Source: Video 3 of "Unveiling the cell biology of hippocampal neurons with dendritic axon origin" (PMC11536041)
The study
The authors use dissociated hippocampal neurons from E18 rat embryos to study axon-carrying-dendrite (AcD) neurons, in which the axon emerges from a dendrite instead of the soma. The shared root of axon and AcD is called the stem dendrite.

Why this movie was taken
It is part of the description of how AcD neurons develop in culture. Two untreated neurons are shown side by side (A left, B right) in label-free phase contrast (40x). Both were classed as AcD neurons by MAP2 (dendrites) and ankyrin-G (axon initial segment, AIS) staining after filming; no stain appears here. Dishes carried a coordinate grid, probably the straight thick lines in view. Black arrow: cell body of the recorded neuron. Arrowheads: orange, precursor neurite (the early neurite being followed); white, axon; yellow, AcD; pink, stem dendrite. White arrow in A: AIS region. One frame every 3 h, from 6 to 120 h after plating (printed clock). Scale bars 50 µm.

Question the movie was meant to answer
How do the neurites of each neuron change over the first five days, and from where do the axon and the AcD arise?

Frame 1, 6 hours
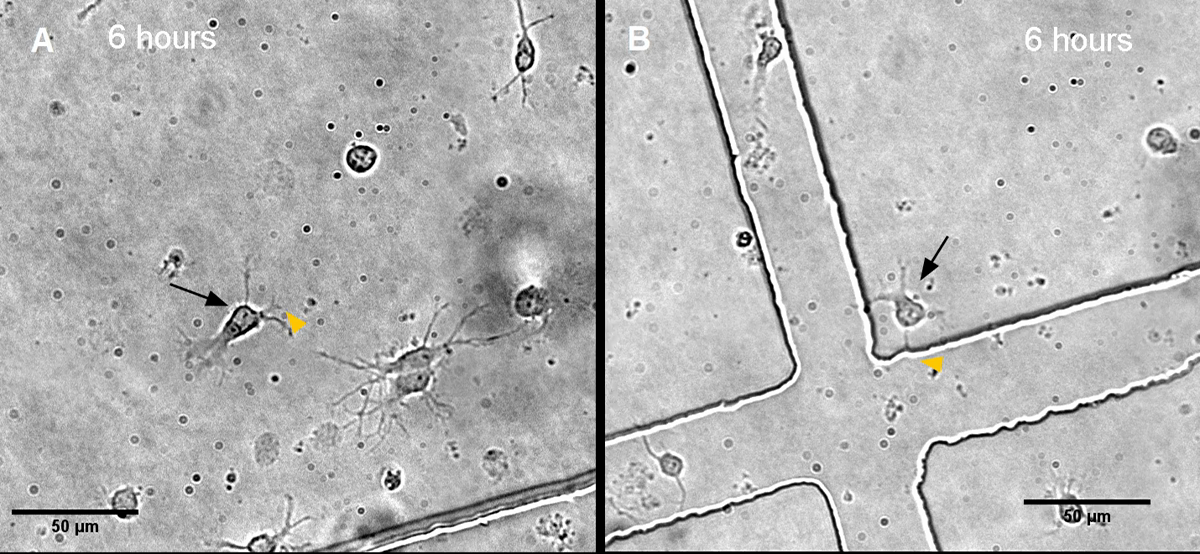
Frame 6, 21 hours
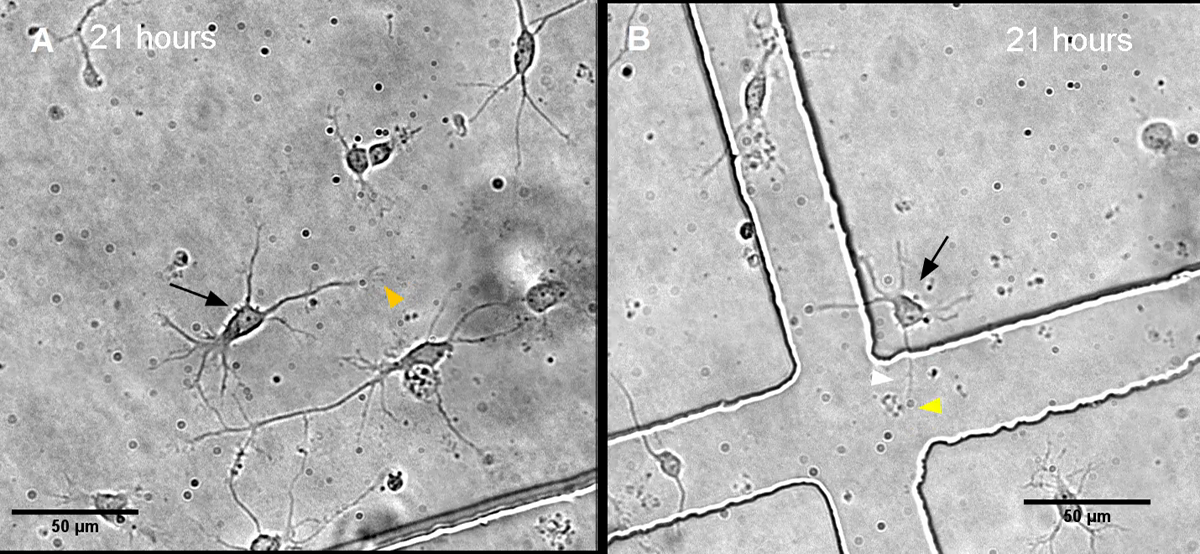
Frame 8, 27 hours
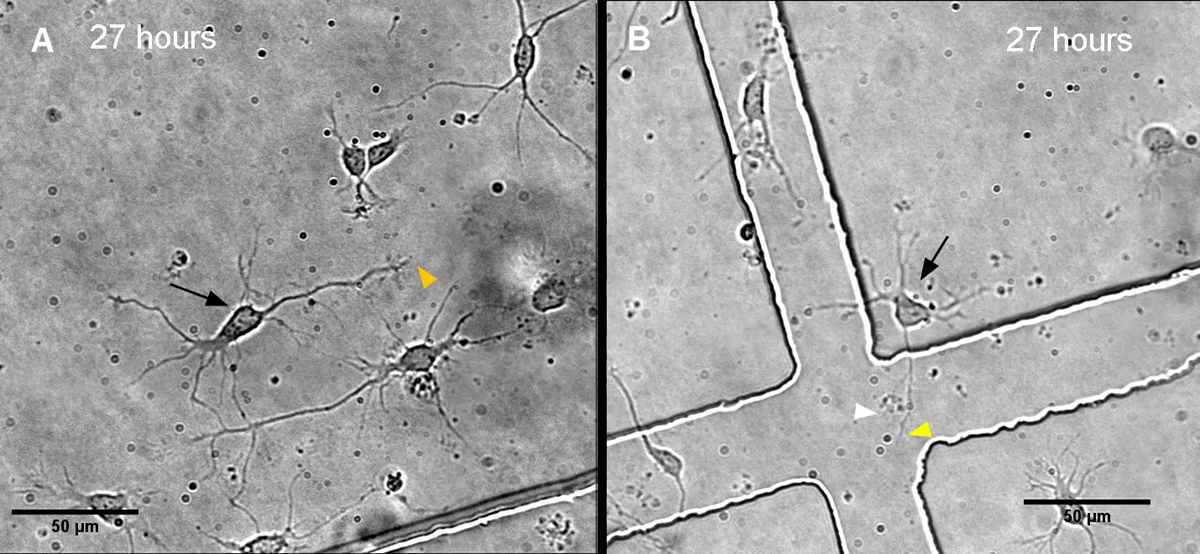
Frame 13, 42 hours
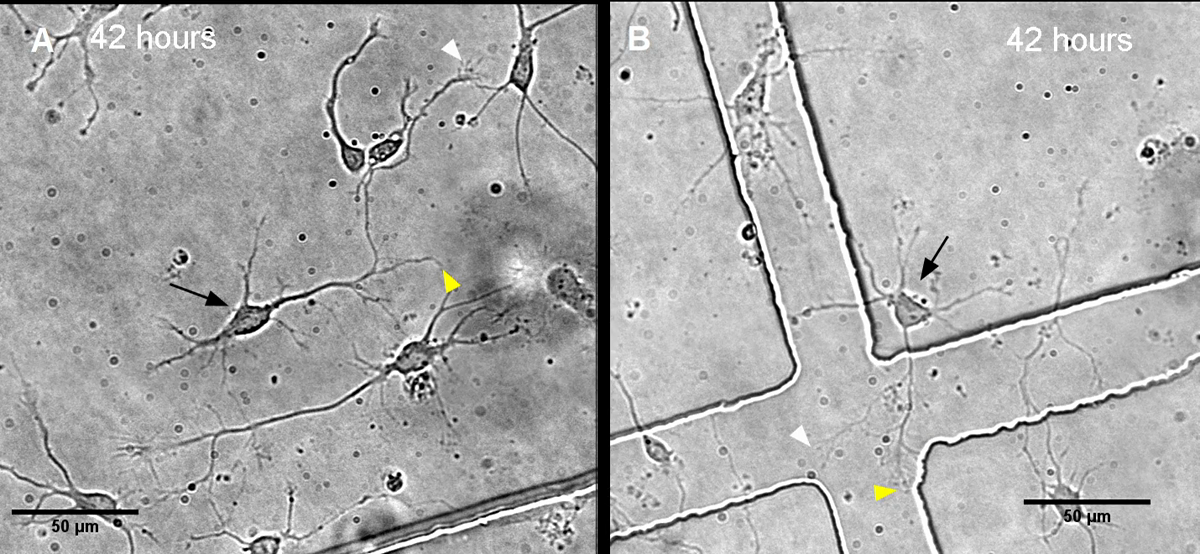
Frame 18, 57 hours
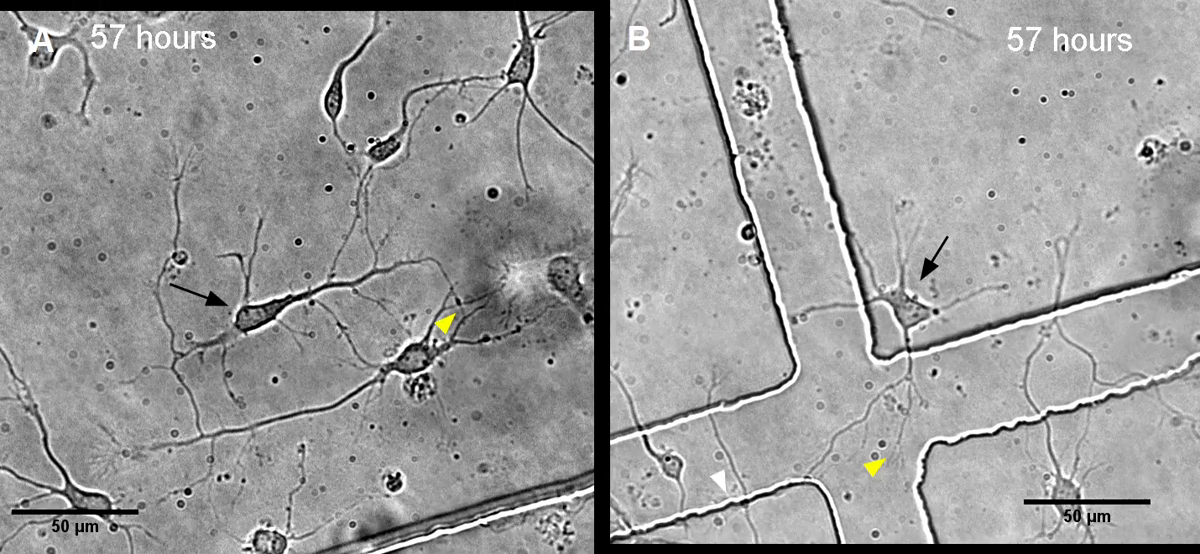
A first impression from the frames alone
A's axon fork appears on the side facing a neighbour's approaching neurite, just before the two join. At 24-27 h the cell pair sends down a neurite, splayed at its end at 27 h, toward A's precursor. A's fork is marked at 30 h and clear at 33 h, pointing at this neurite across a gap of about 8 µm; by 36 h one strand joins them. The order and direction are seen. Branches are known to start as local actin protrusions later invaded by microtubules, and neighbours can bias where this happens. My inference is that a diffusible or filopodial cue from the neighbour placed the branch that became the axon, so the shared root could partly result from an encounter rather than a purely internal programme. Chance meeting is the main alternative.

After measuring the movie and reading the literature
Future axon branch meets a neighbour's neurite
In one cultured neuron, the side branch that became the axon linked up with a neighbouring cell's neurite within about 3 hours of being clearly visible, but the same neurite was already branching more on the opposite side, so the movie does not show that the neighbour chose where the axon grew.

The test that would decide this claim, fork direction against neighbour position in many cells, cannot be run: only three AcD neurons were available, and the full sequence occurs in one of them. What follows describes one cell.

Neuron A's axon arises as a side branch of an early neurite, which itself becomes the axon-carrying dendrite. The first reader proposed that a neighbouring cell pair placed that branch.

The core sequence is real. The pair shows a splayed growth cone facing A at 27 h. At 33 h A has a fork with a faint stub about 8 µm from the neighbour's tip, and at 36 h a continuous strand joins them. Drift is a pixel or less. At 30 h only a dot lies at the arrowhead, so the fork is secure from 33 h. The neighbour's fine processes were already out by 15-21 h, and stayed roughly 18-24 µm from A's shaft until 30 h.

If the neighbour placed the branch, branching should favour its side. With arrowheads masked, the far side carried more side processes at 24, 27, 30 and 33 h at all four thresholds, for example 127 against 41 pixels at 24 h. These are 16 comparisons on one neurite, not 16 samples. At 33 h a far-side collateral of about 24 µm exceeded the 11 µm stub. Against this, the neighbour side was not silent: it exceeded blank field from 27 h and reached parity by 36-39 h. A cue acting locally between frames is not excluded.

Other cells do not repeat the sequence. In Video 2 the collateral leans towards a neighbour's neurite, does not join it by 39 h, and becomes the dendrite. Panel B forks with no neighbour's neurite seen approaching. In Video 1 a non-AcD neurite joins another process without a lasting fork.

I favour branching on both sides followed by a chance meeting, an inference. A weaker idea survives: contact decided which branch became the axon. The joined strand thickened and carries ankyrin-G at day 5, and contact cues for axon choice are known (review PMC4389351). Frames every 3 h without labels cannot separate A's process from the neighbour's. The fork also lies about 46 µm from the soma, beyond the 30 µm plotted in Fig S1B.

Fig S1G shows this cell, but the passages read never mention the neighbour. The paper argues against specific neuronal interactions and leaves open a stochastic origin. The authors' 22 collateral cells could settle whether axon-fated branches touch neighbours first.

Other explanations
(a) Contact decided the branch's FATE, not its place; about 18%. For: the joined strand thickened by 39 h, persisted and carries AnkG; contact cues for axon choice are reviewed in PMC4389351. Against: 1 cell; contact may merely offer a track; Panel B made an axon with no neighbour's neurite seen at its fork.
(b) The neighbour PLACED the branch (first reader's reading); about 8%. For: the stub lies nearly opposite the neighbour's neurite, and neighbour-side processes increase from 27 h. Against: the far side was ahead in 16 of 16 comparisons, the gap showed no steady closing at 21-27 h, and the sequence repeats in 0 of 2 other AcD cells. Not excluded: a local cue acting between 27 and 33 h would fall between frames.
(c) The strand at 36 h is wholly the neighbour's neurite and A's axon is misassigned; about 4%. A partial contribution is likely and cannot be separated without labels. For: the white arrowhead moves about 24 µm from 33 to 36 h, stays near the pair to 39 h, then moves about 64 µm by 42 h, so the marked tip is not one smoothly followed growth cone. Against: the strand outlasts the departure of the right-hand cell by 69 h, and the AnkG strand joins A's MAP2-positive stem at DIV5.

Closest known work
Nearest opened: PMC11536041 (source): same cell and fork, possible stochastic origin raised; no analysis of neighbours. PMC4389351 (review, passages opened): TAG-1 contact stimulates axon formation and N-cadherin acts as a polarity signal; same idea of contact choosing an axon, but for whole neurites or cells, not an AcD fork. The primary papers it cites were not read. PMC8714070 (passages opened): in hippocampal neurons filopodial branches persist while growth-cone splits and lamellipodial branches collapse; bears on which collateral lasts; no neighbour effect in the passages read. Abstract only: PMC11495862 (Drosophila fascicle guides dendrite branching and axon routing by contact); PMC10690106 (AcD interneurons). What is left as new: one described case in which the collateral that became the axon of an AcD neuron joined a neighbour's neurite, with no causal link. No paper linking AcD formation to neurite encounters appeared in six searches of titles and abstracts or a seventh on contact.

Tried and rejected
Drift: rejected, at most 1 px at 24-39 h. Path-intensity medians: contaminated by dots and overlays, not used. Automatic tip tracking: failed; hand-placed points used. First side count was contaminated by arrowheads and is replaced by a masked count at four thresholds with two blank windows. First reader's fork date of 30 h: not supported, only a dot. Exclusive neighbour-side branching: rejected in this cell. Repeats in Videos 1, 2 and panel B: full sequence not found. Shuffled-position test: cannot be run with 3 AcD cells.

